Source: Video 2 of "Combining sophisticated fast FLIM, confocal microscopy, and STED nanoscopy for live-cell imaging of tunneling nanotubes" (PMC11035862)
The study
The authors develop low-light, fluorescence-lifetime-based imaging to film tunneling nanotubes (TNTs, thin processes that connect distant cells) in living, untreated cultures of H28, a human pleural mesothelial cancer cell line that forms TNTs spontaneously. They distinguish a longer, thicker type (TNT1) from a shorter, thinner type (TNT2).

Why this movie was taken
It tests triple labeling of living cells joined by a TNT1. Magenta is SiR700-actin (actin cytoskeleton), yellow is LBL-Dye M715 (mitochondria) and red/orange is SPY620-DNA (nuclei). All three dyes were excited with one wavelength (618 nm), collected on a single detector and separated afterwards by fluorescence lifetime; verapamil was included during dye loading. Single panel, confocal overlay, 86x water objective, 37°C and 5% CO2. One image every 5 s for about 10 min (118 frames). No clock or scale bar is printed, and the pixel size is not given.

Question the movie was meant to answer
How do the actin and mitochondrial signals in the TNT1 and the connected cell bodies behave over about 10 min, and does the fluorescence hold up under repeated imaging?

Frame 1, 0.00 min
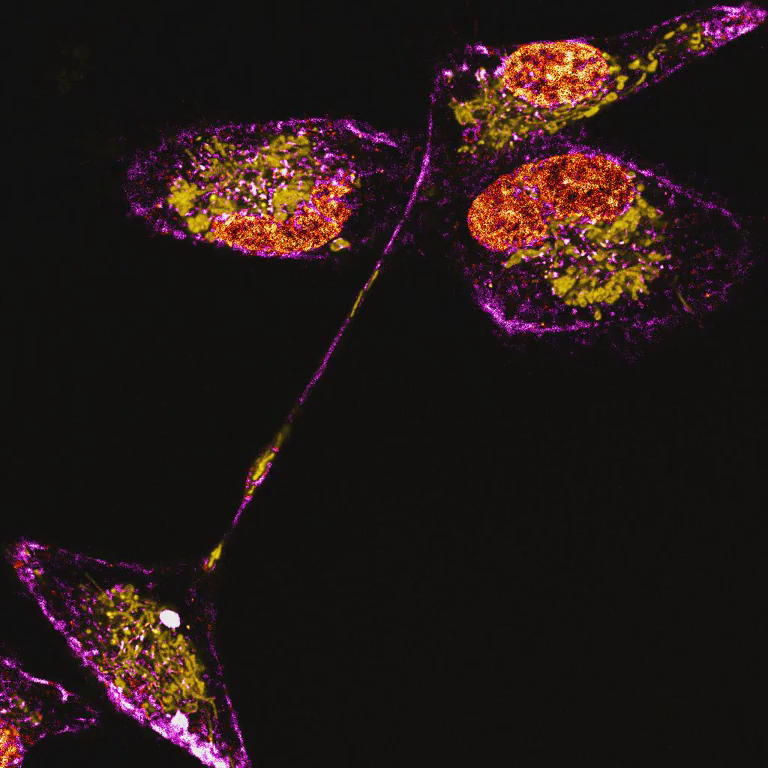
Tunneling nanotubes are thin, membrane-bound processes built on actin. In other work, the thicker kinds also contain microtubules, along which motors can haul mitochondria and vesicles, and some of these tubes join the cytoplasm of the cells they connect. Here a TNT1 bridges a triangular H28 cell and a distant group of three cells, reaching the actin-rich edge of the uppermost one after passing the thin margins of its neighbours. The film asks whether mitochondria move along this bridge, whether its actin holds, and whether the dyes last.

The bridge is intact and already loaded. SiR700-actin marks nearly its whole length, and LBL-Dye M715 shows mitochondria at its base on the triangular cell, in a swelling farther along and as slender threads near mid-span. The swelling probably forms because the cargo is wider than the tube and stretches its membrane; one frame cannot show direction or transfer.

The cell bodies look healthy: actin lines their edges, and mitochondria form networks beside the nuclei, nestling into the nuclear indentation in two cells. The chromatin is uncondensed, so these cells are in interphase. The triangular cell shows no nucleus, probably because it lies outside this optical section. Its compact, very bright patches could be dense actin or dye-laden vesicles.

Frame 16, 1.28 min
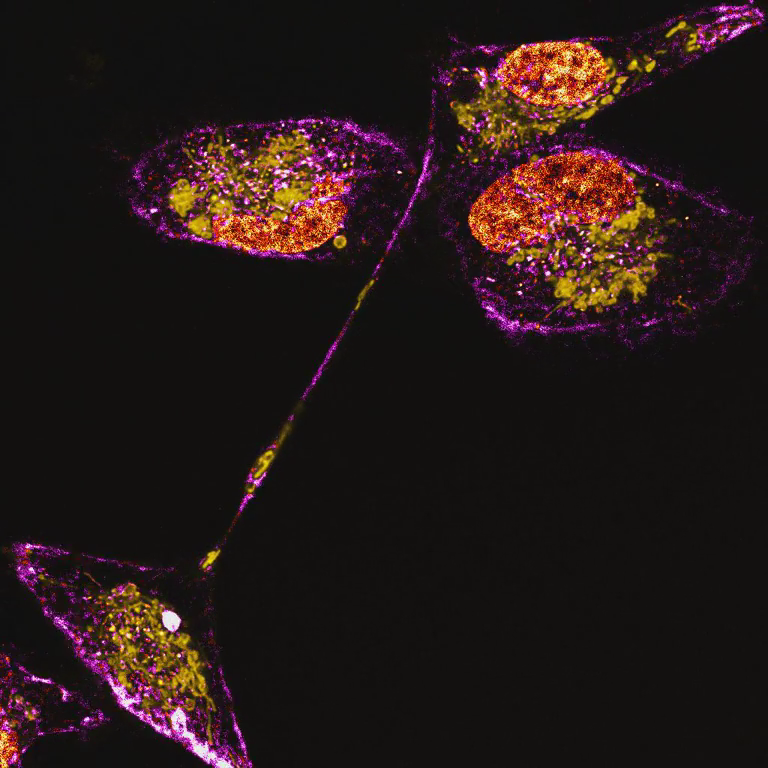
The bridge is reshaping its cargo rather than delivering it. The mitochondria at its base and in the swelling shift only slightly, but the two overlapping threads near mid-span draw together: the end nearer the triangular cell creeps forward while the far end slips back, so they span about a third less of the tube. Two mitochondria sliding past each other, or one folding, would do this. In other work, mitochondria in TNTs average about 30 nm/s (PMC11011538) and reach at most about 80 nm/s (PMC4572865), slower than in axons, so small shifts in a minute need not mean stuck cargo. The mitochondrion in the swelling now shows a looped outline, and a fainter patch just ahead of it, probably out of focus, reaches farther along the tube. SiR700-actin still traces most of the bridge.

Traffic is livelier in the cell bodies. Bright puncta change position from moment to moment through the cytoplasm of the cell group, as motor-driven vesicles would. They are probably endosomes or lysosomes that trapped dye, so their DNA-like signal need not be DNA. A rounded mitochondrion beside the left cell's nucleus resolves into a ring, either a donut or a swollen organelle with labelled membrane. Nuclei and mitochondria show no obvious fading.

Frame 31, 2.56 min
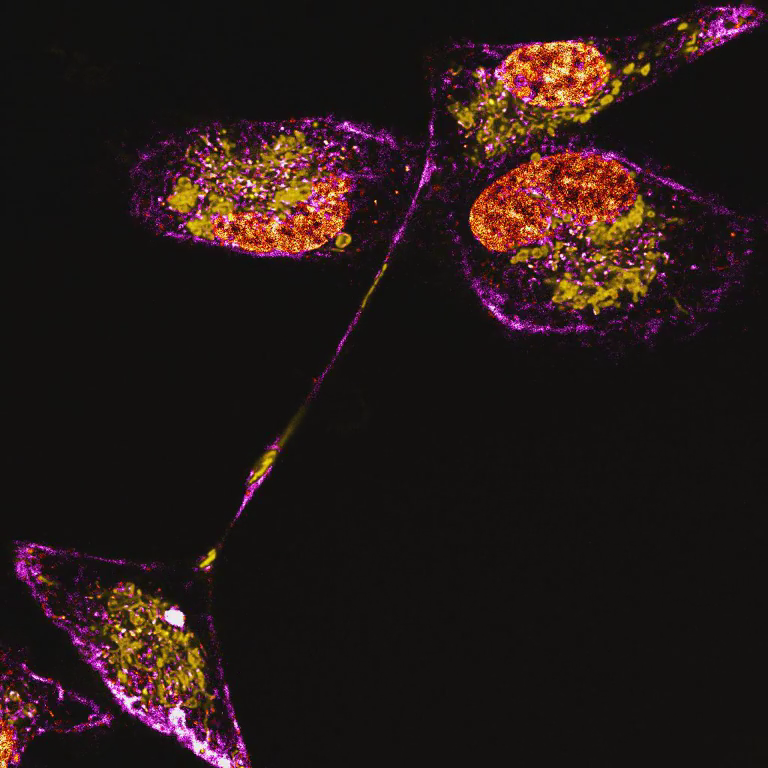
One end of the mid-bridge cargo now sets off toward the cell group. The end nearer the triangular cell stays almost fixed, while the far end, which had slipped back, turns round and from about 2.1 min advances quickly enough to leave the thread clearly longer and thinner. A motor pulling one end of a tethered mitochondrion would produce this; so would two overlapping mitochondria sliding apart. It is extension so far, not transfer.

The swelling also reorganises. A small mitochondrial fragment behind its main mitochondrion is lost as a separate piece within about 5 s near 1.9 min, probably joining the larger one, whose tail now reaches back. A wedge rich in SiR700-actin takes the fragment's place on the side facing the triangular cell, through local assembly or compaction. The mitochondrion at the tube's base holds position.

In the cell with the deeply indented nucleus, a small round mitochondrion becomes distinct against the upper nuclear edge by 1.9 min and stays, having moved there or risen into focus. The ring-shaped mitochondrion in the left cell persists, so the ring is a lasting shape. No label shows clear fading.

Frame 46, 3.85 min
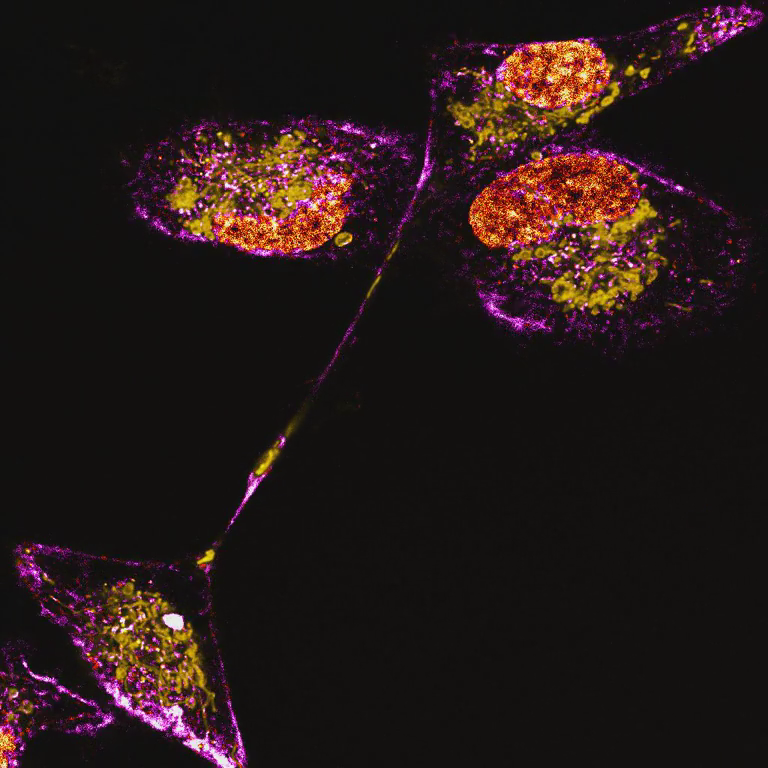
The leading part of the mid-bridge cargo is now being carried along the tube. Its front continues toward the cell group, covering about a fifth of the indented nucleus's length since 2.1 min. If that nucleus is about 20 µm long, a guess, this is roughly 40 nm/s, ordinary for mitochondria inside TNTs in other work (PMC11011538, PMC4572865). The trailing part follows more slowly, and from about 3.1 min a gap with little LBL-Dye M715 separates the two. They may be two mitochondria that lay side by side from the start, or one drawn into a thread too thin to see; fission is possible but not shown.

The mitochondrion in the swelling edges the same way only slightly, with the actin-rich wedge still behind it, and the one at the tube's base stays put, so the cargo does not move as one train. Nothing has entered the cell group.

SiR700-actin still marks the bridge, but it becomes patchier along the lower edge of the cell with the indented nucleus. Cortical remodelling or that edge leaving focus fits better than general bleaching, because the triangular cell's edge stays bright, as do mitochondria and nuclei.

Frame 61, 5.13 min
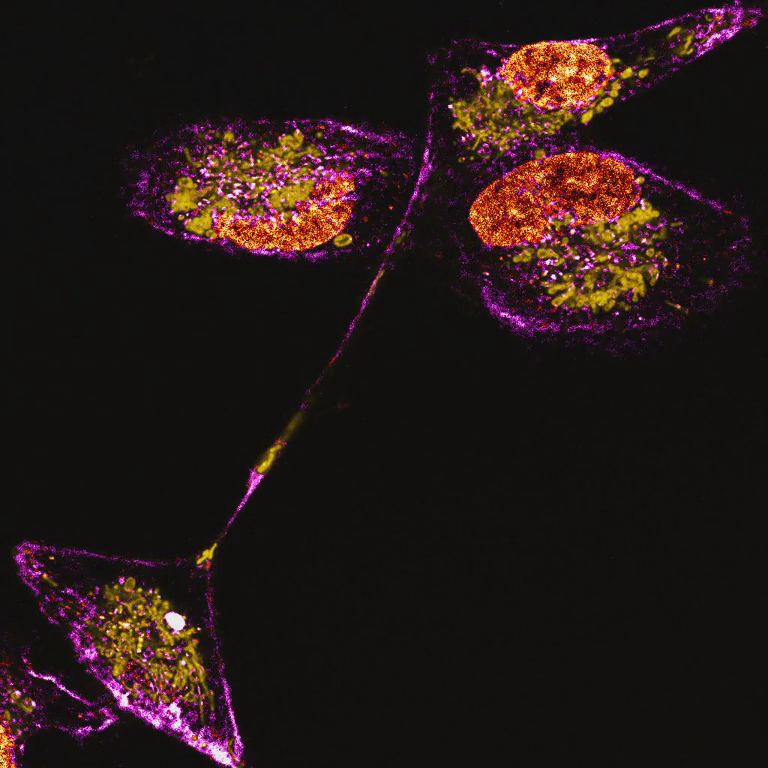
The mid-bridge cargo pauses. Its leading part moves a little farther until about 4.4 min and then stops, becoming dimmer and blurred as if leaving focus, while the trailing part creeps only slightly. Stop-and-go movement of this kind is also described for mitochondria in TNTs of other cells (PMC11011538).

The trailing part loses much of its LBL-Dye M715 signal within about 5 s near 4.6 min without moving away, just as signals assigned to actin and the DNA dye rise at the same spot. The total brightness there barely falls, so actin or a dye-bearing vesicle crowding the narrow tube, or uncertain lifetime assignment, fits better than loss of the organelle or bleaching. Mitochondria in the swelling, at the tube base and in the cell bodies stay bright.

The mitochondrion at the tube base changes from compact to forked from about 4.9 min, sending a prong into the tube without leaving, so anchored cargo is still reshaping. SiR700-actin continues to trace the bridge, and along the lower edge of the cell with the indented nucleus it again forms a longer band. That recovery supports cortical remodelling or focus drift over bleaching.

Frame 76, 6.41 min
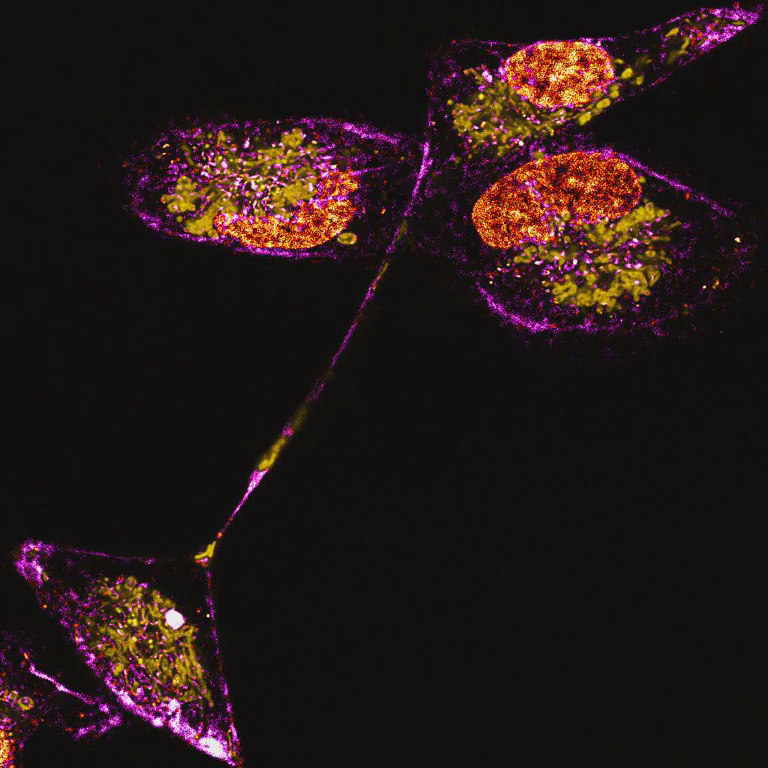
The leading mid-bridge mitochondrion starts moving again. After holding still until about 5.5 min, its faint, blurred profile advances toward the cell group, alongside the thin margins of the neighbouring cells, and the trailing part creeps after it. The renewed advance argues against a permanent tether.

The mitochondrion in the swelling moves forward only slightly, but its front thins into a dimmer segment. The faint patch ahead of it has also crept along the tube, its rear withdrawing from the swelling, so it is probably a separate mitochondrion lying out of focus. A fainter spot appears still farther along near 6.1 min; it could have moved or come into focus.

A compact punctum assigned to the DNA dye brightens at the rear of the trailing mitochondrion near 6.0 min, then is hard to find by 6.4 min. With so few photons, a dye-laden vesicle and lifetime misassignment cannot be told apart.

The base mitochondrion remains anchored and the left cell's ring persists. SiR700-actin still traces the tube, and nuclei and cell-body mitochondria in the cell group show no obvious fading. No mitochondrion is seen entering the cell group.

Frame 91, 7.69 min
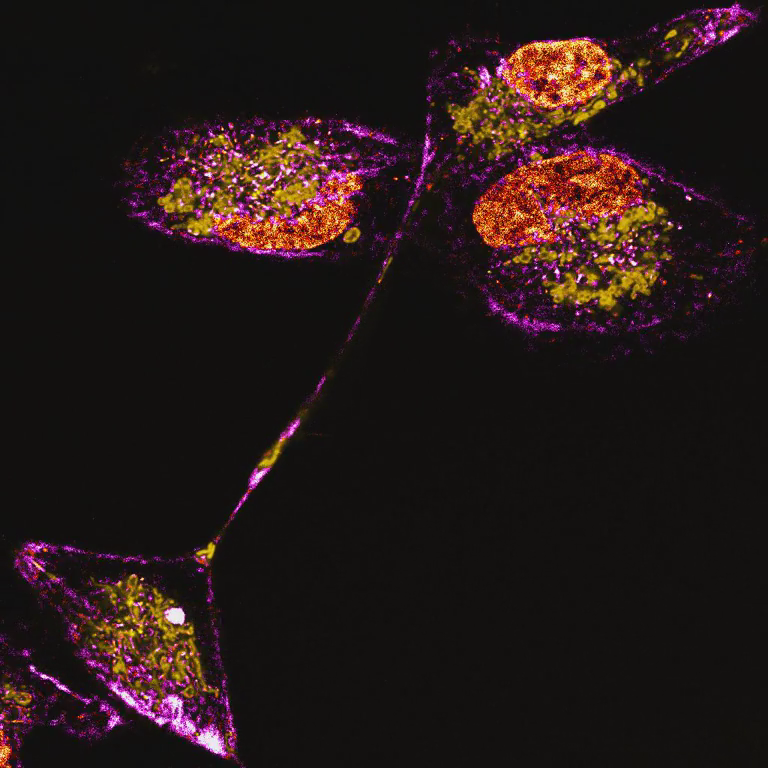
The bridge is still carrying its leading mitochondrion while actin rearranges around the one in the swelling. The leading mid-bridge mitochondrion is faint but traceable: it stretches and advances farther toward the cell group until about 7.2 min, then separates into two dim profiles as it thins or leaves focus. The trailing one creeps after it. This is slow, uneven transport, although no entry into a cell is seen.

From about 7.3 min, SiR700-actin strengthens just ahead of the mitochondrion in the swelling, more than doubling within half a minute, so actin-rich segments now flank it on both sides. The actin lies where the rear of the faint mitochondrial patch had been. Local assembly or compacted actin might explain this and could help hold the organelle, but the tube shifting in focus or lifetime misassignment is also possible. Actin toward mid-span dims, probably through uneven content or focus rather than a break.

The DNA-dye signal at the trailing mitochondrion's rear returns near 7.0 and 7.5 min, fitting a lingering vesicle or misassignment. The base mitochondrion remains anchored, while the left cell's ring shifts slightly away from the nucleus, intact. Nuclei and cell-body mitochondria remain bright.

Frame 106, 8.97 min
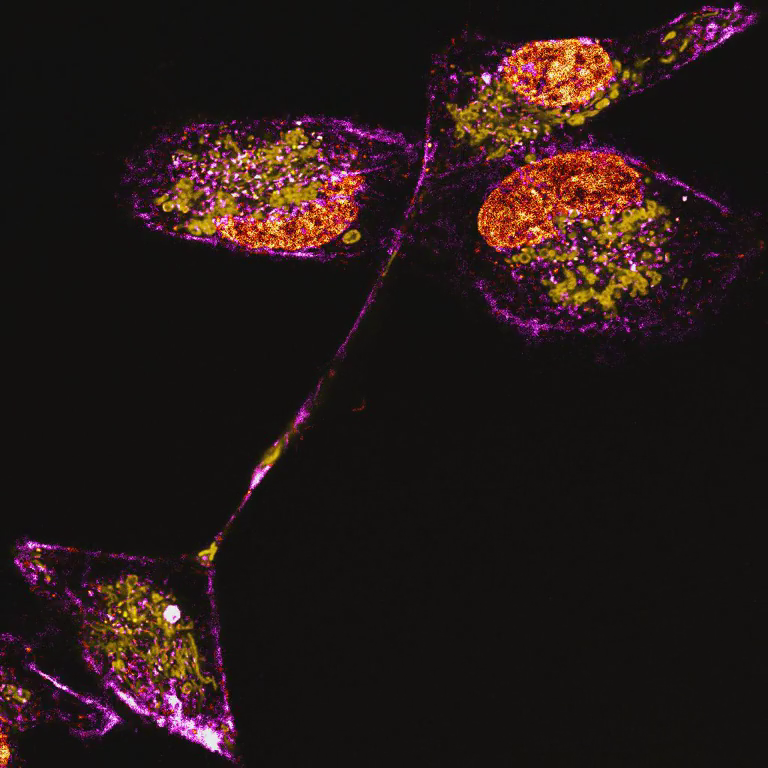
The bridge's leading mitochondrion fades from view before any delivery is seen. It makes little further headway after about 8.2 min and breaks into faint fragments, mixed with puncta assigned to the DNA dye, so thinning, loss of focus and uncertain lifetime assignment cannot be separated. The trailing mid-bridge mitochondrion still creeps toward the cell group as a thin LBL-Dye M715 thread, faint but clear. The mitochondrion in the swelling advances very little, with actin-rich segments still on both sides, and the base mitochondrion stays anchored. Differently restrained cargo in one tube probably reflects local tethering or a tight fit.

SiR700-actin is again traceable through mid-span, although weak, supporting uneven content or focus over a break as the cause of its gaps. Puncta assigned to the DNA dye appear at changing places along the tube; they may be vesicles, but cannot be tracked reliably.

The indented nucleus shifts slightly away from the bridge as a whole, probably through cytoskeletal forces or slight cell movement. Actin along that cell's lower edge becomes more diffuse again. Nuclei and cell-body mitochondria in the cell group remain bright, so the labels are holding up there.

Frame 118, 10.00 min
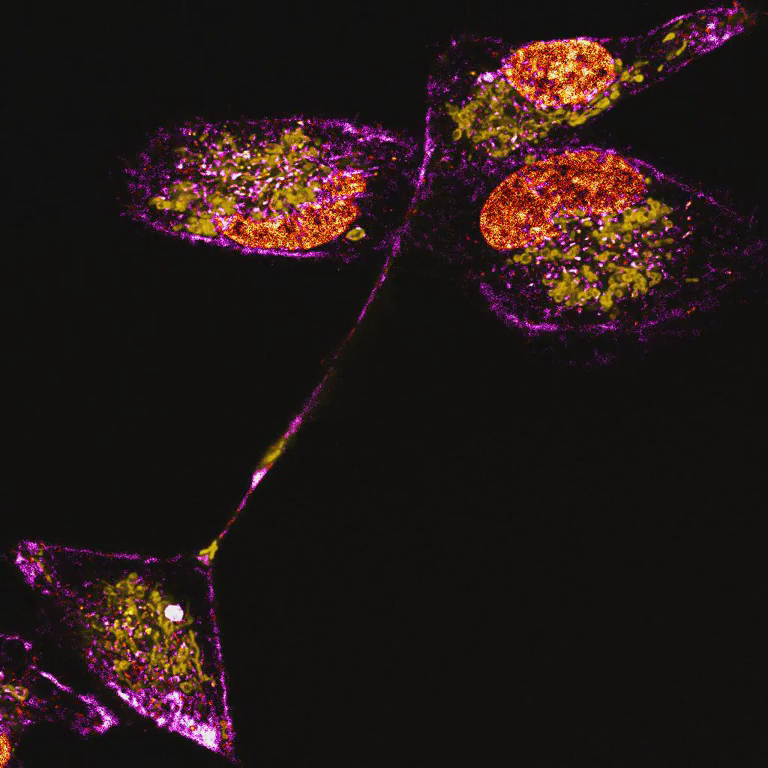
The bridge ends the film intact, with cargo still inside and no visible delivery. The trailing mid-bridge mitochondrion is a short LBL-Dye M715 profile, briefly looped, until about 9.3 min. A narrow streak assigned to the DNA dye then appears at nearly the same place, and by 10.0 min neither is distinct. The organelle probably thinned or left focus, with few photons making its lifetime assignment unreliable. Of the leading one, only a faint spot mixed with DNA-dye signal remains where it was last seen. Neither is followed into a cell, so transfer is unproven rather than excluded. The base mitochondrion stays anchored, and the one in the swelling blurs a little but remains between actin-rich segments.

The left cell's ring becomes less regular yet persists. SiR700-actin dims toward mid-span without a clear break, while actin along the indented-nucleus cell's lower edge becomes patchy near 9.5 min and then forms a band again.

Over 10 min, the movie shows stop-and-go movement of mid-bridge mitochondria toward the cell group along a stable tube, without visible delivery. Bright nuclei, cell-body mitochondria and actin edges argue against strong bleaching, although the overlay cannot quantify small losses.

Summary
TNT1 is an actin-supported tube linking a triangular H28 cell to the uppermost of three distant cells. In other work, thicker TNTs also contain microtubules along which mitochondria travel (PMC4572865); microtubules and motors are not labelled here.

The bridge already holds mitochondria at 0.00 min, and each behaves differently. The one at the base stays anchored but becomes forked by 5.13 min. Two overlapping threads near mid-span first draw together by 1.28 min. From about 2.1 min the leading one moves toward the cell group, pauses near 4.4–5.5 min, advances again until about 8.2 min and fades; the trailing one creeps the same way and is not distinct at 10.00 min. The one in the swelling creeps forward by a little over half its length. A faint patch ahead of it, present from the start, creeps too and is lost near 8 min.

The leading mitochondrion covers about a quarter of the indented nucleus's length in its fastest 2 min, roughly 40 nm/s if that nucleus is about 20 µm long (a guess). This matches mitochondria in other TNTs, about 30 nm/s on average (PMC11011538) and at most about 80 nm/s (PMC4572865). Slow motor-driven transport with pauses is therefore plausible, with tethering or a tight fit holding other cargo. Part of the creep may be the tube itself shifting, since actin near the cell group moves about as far as the swelling. No mitochondrion visibly enters a cell.

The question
The movie answers this partly. SiR700-actin outlines the bridge throughout, with no clear break; it strengthens around the swelling and falls by about half toward mid-span (compare 1.28 and 7.69 min). Mitochondria in the tube travel, reshape or stay anchored (0.00, 2.56, 5.13 and 7.69 min), while those in cell bodies keep reshaping. Actin at cell edges remodels locally.

Nuclear signal and overall actin signal in the cell bodies do not fall appreciably over 10 min. Mitochondrial signal changes by only a few percent in two cells of the group, but falls by under a tenth in the left cell and about a sixth in the triangular cell. This unevenness suggests local focus or shape changes rather than strong general bleaching. Modest bleaching cannot be excluded from a processed overlay. Focus changes and uncertain lifetime assignment leave the mid-bridge mitochondria's fate, and transfer, unresolved.

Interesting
1. Actin forms a wedge behind the swelling's mitochondrion from about 1.9 min, as a small mitochondrial fragment there disappears, and appears ahead of it from about 7.3 min. It could hold or push the organelle, or simply fill space. The change is clear; its role is a guess, and lifetime misassignment could contribute. Z-stacks, a membrane label and acute, low-dose actin inhibition would help.

2. Some mitochondria are rings or rounded: one persists beside the left cell's nucleus, and others are visible in the indented-nucleus cell from about 1.3 min, perhaps more clearly by 7.69–10.00 min. They could be normal donuts or stress from light, dye or verapamil. The persistent ring is certain; an increase is not, since focus could explain it. Compare unlabelled, verapamil-free and low-light controls, and measure membrane potential.

3. Nuclei in the cell group shift in the same direction, the indented one most, by about 6% of its length, and the left cell's ring moves along with its nucleus. The triangular cell instead draws toward the cell group, so stage drift alone does not explain this. It might reflect cytoskeletal forces or tension along the bridge. Confidence is low to moderate; track nuclei against fixed beads, with and without myosin inhibition.

